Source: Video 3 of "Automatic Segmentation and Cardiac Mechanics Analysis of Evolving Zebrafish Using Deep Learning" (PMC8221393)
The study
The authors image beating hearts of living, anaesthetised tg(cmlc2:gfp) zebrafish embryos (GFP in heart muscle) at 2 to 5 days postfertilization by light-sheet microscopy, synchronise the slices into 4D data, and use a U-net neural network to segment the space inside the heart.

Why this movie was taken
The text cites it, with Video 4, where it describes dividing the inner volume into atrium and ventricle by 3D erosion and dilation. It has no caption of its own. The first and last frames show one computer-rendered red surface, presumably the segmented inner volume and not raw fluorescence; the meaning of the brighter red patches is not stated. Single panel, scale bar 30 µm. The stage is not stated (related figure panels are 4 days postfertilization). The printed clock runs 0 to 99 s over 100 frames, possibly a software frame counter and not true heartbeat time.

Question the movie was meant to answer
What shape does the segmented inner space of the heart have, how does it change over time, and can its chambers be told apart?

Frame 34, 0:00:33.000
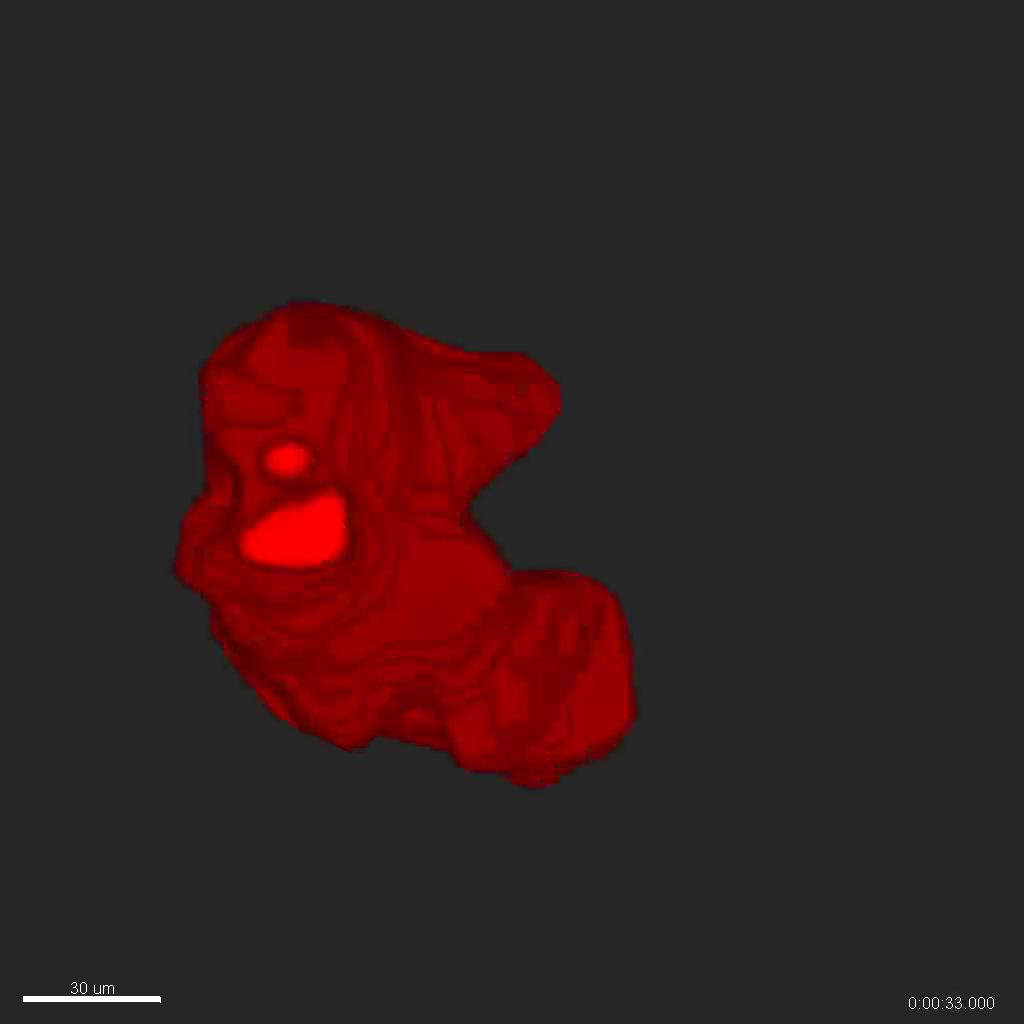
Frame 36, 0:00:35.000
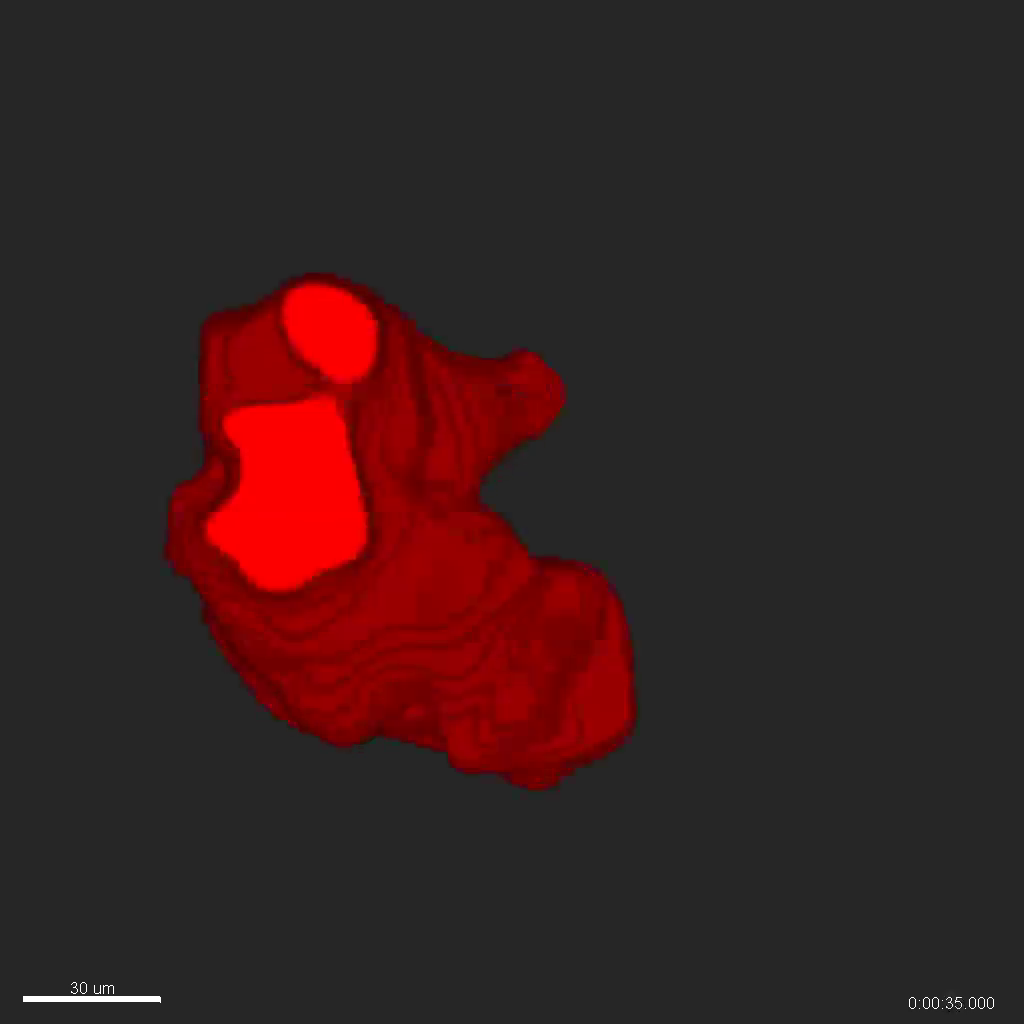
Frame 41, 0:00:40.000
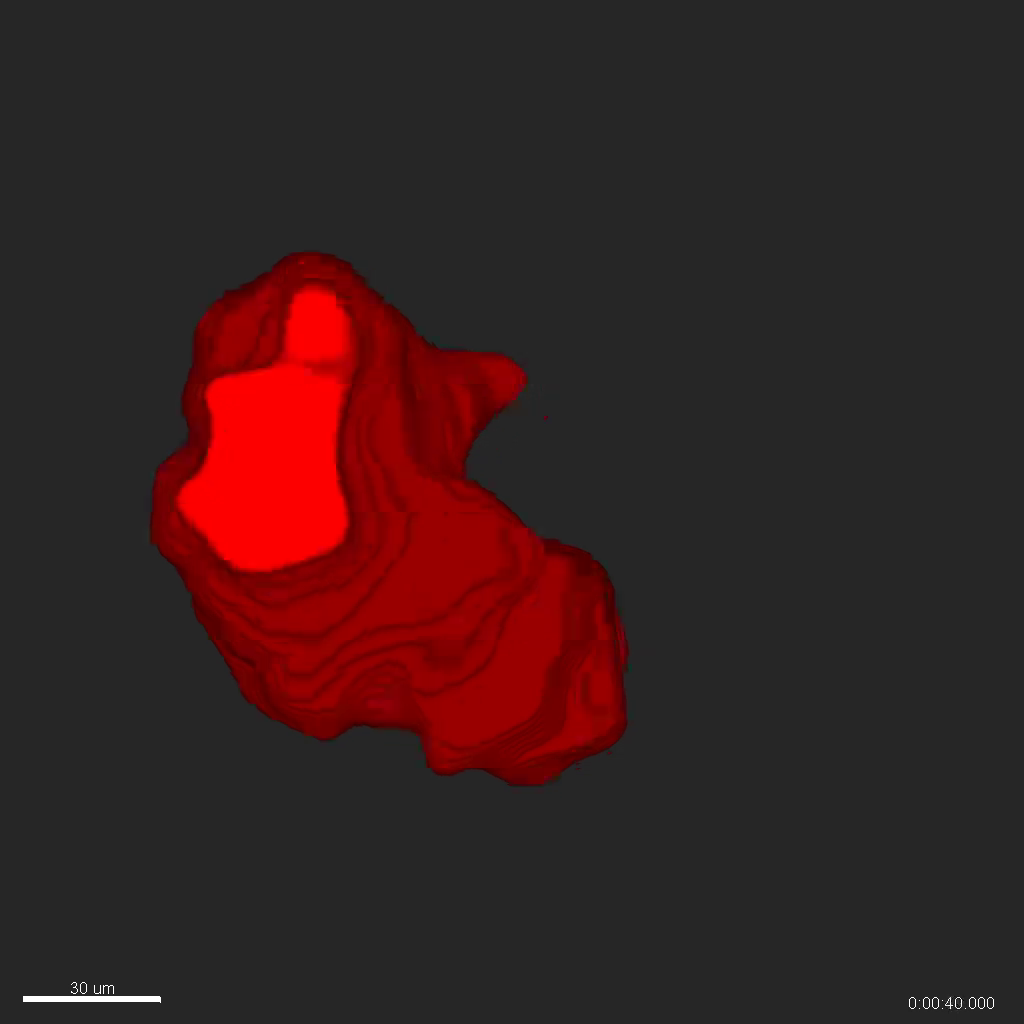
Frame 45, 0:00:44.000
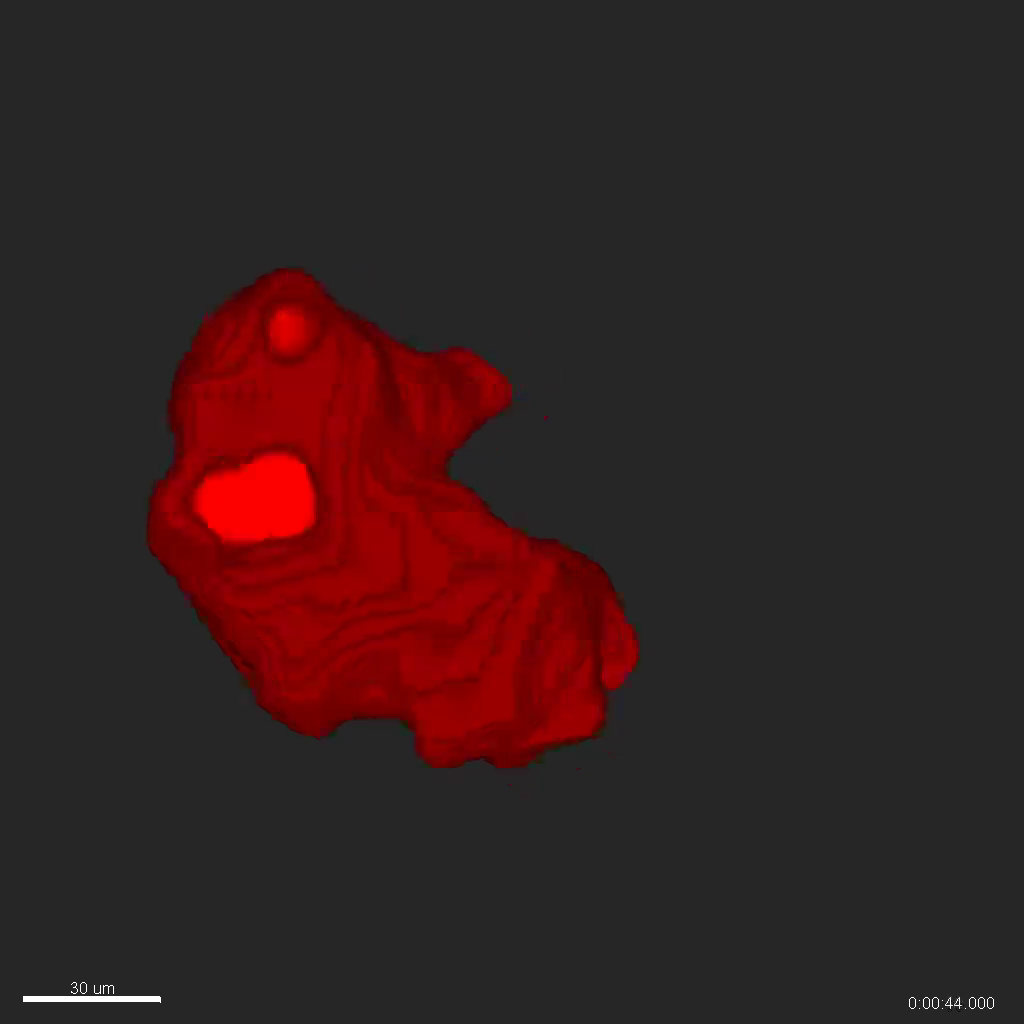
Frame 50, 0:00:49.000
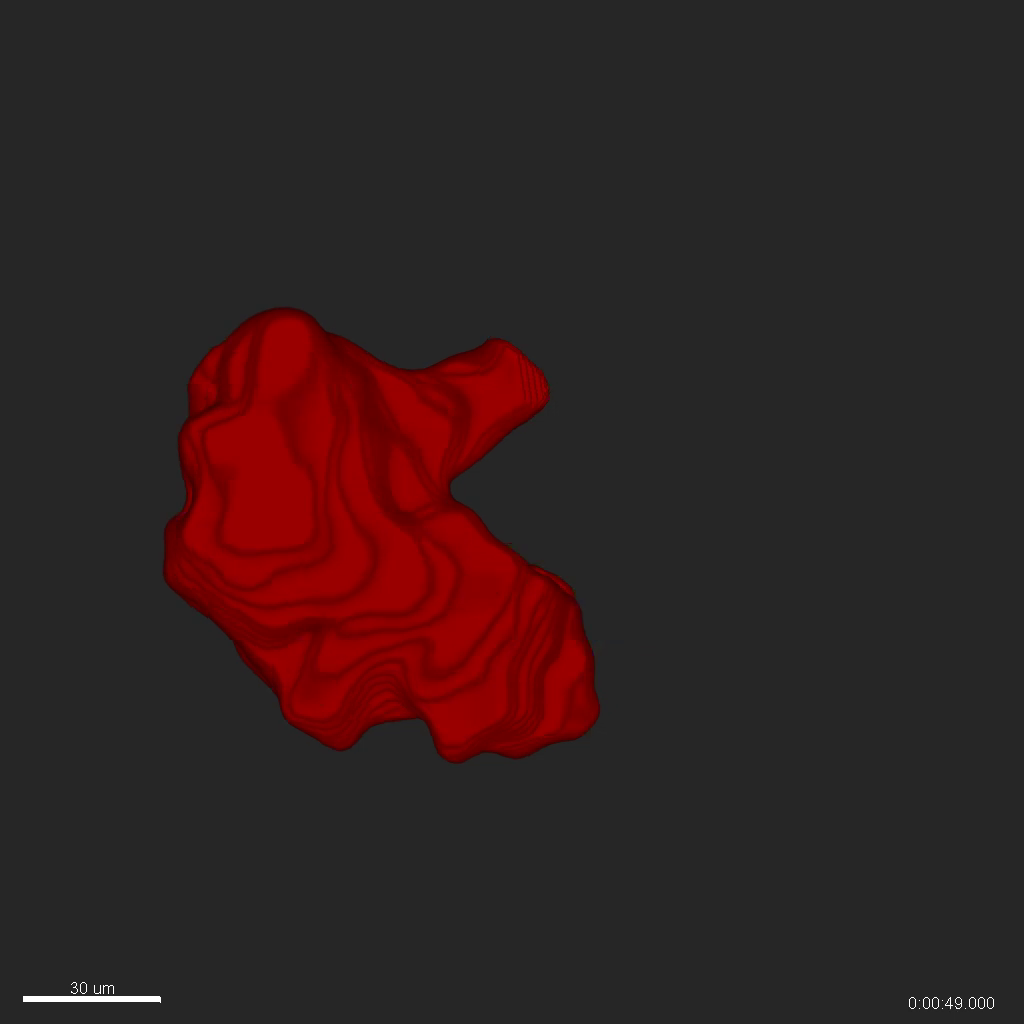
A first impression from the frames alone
The blunt lobe is cut off at its squeezed neck at the same phase of all three beats. Frames: the lobe is present at frame 26, missing at 29, back by 32. It is truncated at 60-63 and present at 66, then truncated at 94-97 and present at 99. The truncated ends at 63 and 97 are flat, finely striped facets, the texture also seen on the slim lobe's tip (22, 49, 97), so both look like cut surfaces. The earlier notes say the undivided companion keeps this lobe during the first loss. Inference: erosion breaks the neck when the muscle squeezes it thinnest, so the loss follows the heartbeat and would make the chamber look too small at end-systole, overstating ejection.

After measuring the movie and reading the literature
Software cuts off part of the contracting ventricle
In this computer model of one beating fish-embryo heart, a lobe making up about a tenth of the visible ventricle vanishes for four to five frames at the end of each of three squeezes, although the undivided model of the same heart keeps it in the one beat that can be compared, so the chamber-splitting software rather than the heart most likely removes it.

This movie shows the inner space of one zebrafish embryo's ventricle after software has split it from the atrium. At the end of each of three contractions the lower-right part of the chamber disappears. The lobe's area falls from about 16,500-17,000 pixels to 2,000-3,500, over frames 28-31, 60-64 and 93-97, then returns within one frame. These steps are 14 to 29 times the usual frame-to-frame change, and the lobe was not shrinking beforehand.

A muscle wave or closing valve could empty that region, so the test is the undivided model of the same heart. One rotation fitted on early frames lays Video 1's ventricle over this one with 0.87 overlap, and atrial areas tie the clocks (correlation 0.98). In both Video 1 frames that fall in the lost window of beat 1, about 70% of the lower lobe has no counterpart in the separated ventricle; in the other 20 frames 12-31% is uncovered. The undivided heart keeps the lobe in 22 of 22 frames, and the separated atrium does not gain it. The loss therefore most likely arises when the chambers are divided. Beats 2 and 3 have no such control, and uncaptioned Video 1 might be the manual outline.

How the division removes the lobe is not shown. The first reader suggested a neck at its thinnest, but the lobe is thinnest earlier, when most of it is kept. I suggested that the passage to the atrium is then widest, so the software must erode more deeply. The depth needed does peak in the lost frames, at about 14.5 um, close to the lobe's half-thickness of about 15 um. But that margin is even smaller at frames 10-11, where the lobe survives, and a two-dimensional imitation of the procedure removed only 22-52% of the lobe in the lost frames, without the abrupt step. The slim lobe shortens in the same frame in all three beats but regrows before the blunt lobe returns. Silhouettes cannot settle this; the 3D masks would.

The paper does not mention the loss but plots a matching notch: its 4-day ventricle volume drops from about 3.8 to 3.2 x10^5 cubic um at this phase in each beat while the total volume hardly changes. Because end-systolic volume is taken at the most contracted point, the notch would set it; by my reading the ejection fraction would be about 50% rather than 58%.

This is an analysis artefact of a known general kind, seen in one heart, useful to anyone reusing the method. It is not a finding about heart biology.

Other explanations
1. The lumen really closes in late systole, or an outflow valve shuts (about 0.05). For: right phase in 3 of 3 beats. Against: Video 1 of the same heart keeps a growing lobe at main 29 and 31; loss and return are steps; Fig 5A's most contracted panels still show a lower green lobe.
2. The neural network, not the division, drops the lobe (about 0.06). For: Video 1 might be the manual segmentation, since the text cites Videos 1-2 for validation and there are no captions. Against: the plotted total volume does not fall with the ventricle; Fig 3E gives Dice 0.95 +/- 0.02.
3. Rendering, clipping or splice fault (about 0.02). Against: the body changes smoothly through the loss, 3 of 3 beats agree, and the plotted volumes carry a matching step.
4. The lobe is transferred to the atrium label. Against: Video 2 shows no such piece. Atrial volume peaks close to the step in beat 1, probably an atrial stub lengthening at Video 2 frame 27.
5. Within the division account: neck thinnest (first reader), canal widest (mine), or a manual or tuning choice in the unseen code. My 2D imitation does not decide between them.

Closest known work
Nearest opened: PMC8221393 (the source). Same: it describes the division and plots the notch. Left as new: that the notch coincides with a lobe missing from the separated ventricle but present in the undivided heart, and that it would lower ESV.
PMC6826023 (Akerberg 2019, CFIN; opened at selected passages): zebrafish chamber volumes from light-sheet images, but a network labels atrium and ventricle directly; the passages read report no phase-locked loss.
PMC10283270 (2023, opened at selected passages): 4D zebrafish contractility by nuclei tracking; nothing relevant returned for erosion, dilation or outflow.
PMC5679653 (search only, not opened): ventricle motion by deformable registration.
Established knowledge: erosion then dilation removes parts thinner than the structuring element, so this is an instance of a known kind of error. Seven searches gave no report of it.

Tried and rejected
A 2D imitation of the division on Video 1's silhouettes (three element shapes, three size limits) did not reproduce the abrupt 70% loss at frames 15-16; with no size limit or square elements it also split off fragments instead of the atrium in some frames (noAV). The margin test does not single out the lost frames. Striped facets as proof of a cut: weak. Neck thinnest at the loss: not supported. A vertical bridge-width measure failed (0.4-3 um where the bridge is plainly thick) and was replaced by the distance-transform saddle. Matching Video 1 to Video 2 by silhouette overlap was ambiguous, so the area correlation was used. Digitising Fig 5B by script was impossible; its values are read by eye. Video 4 could not be used.

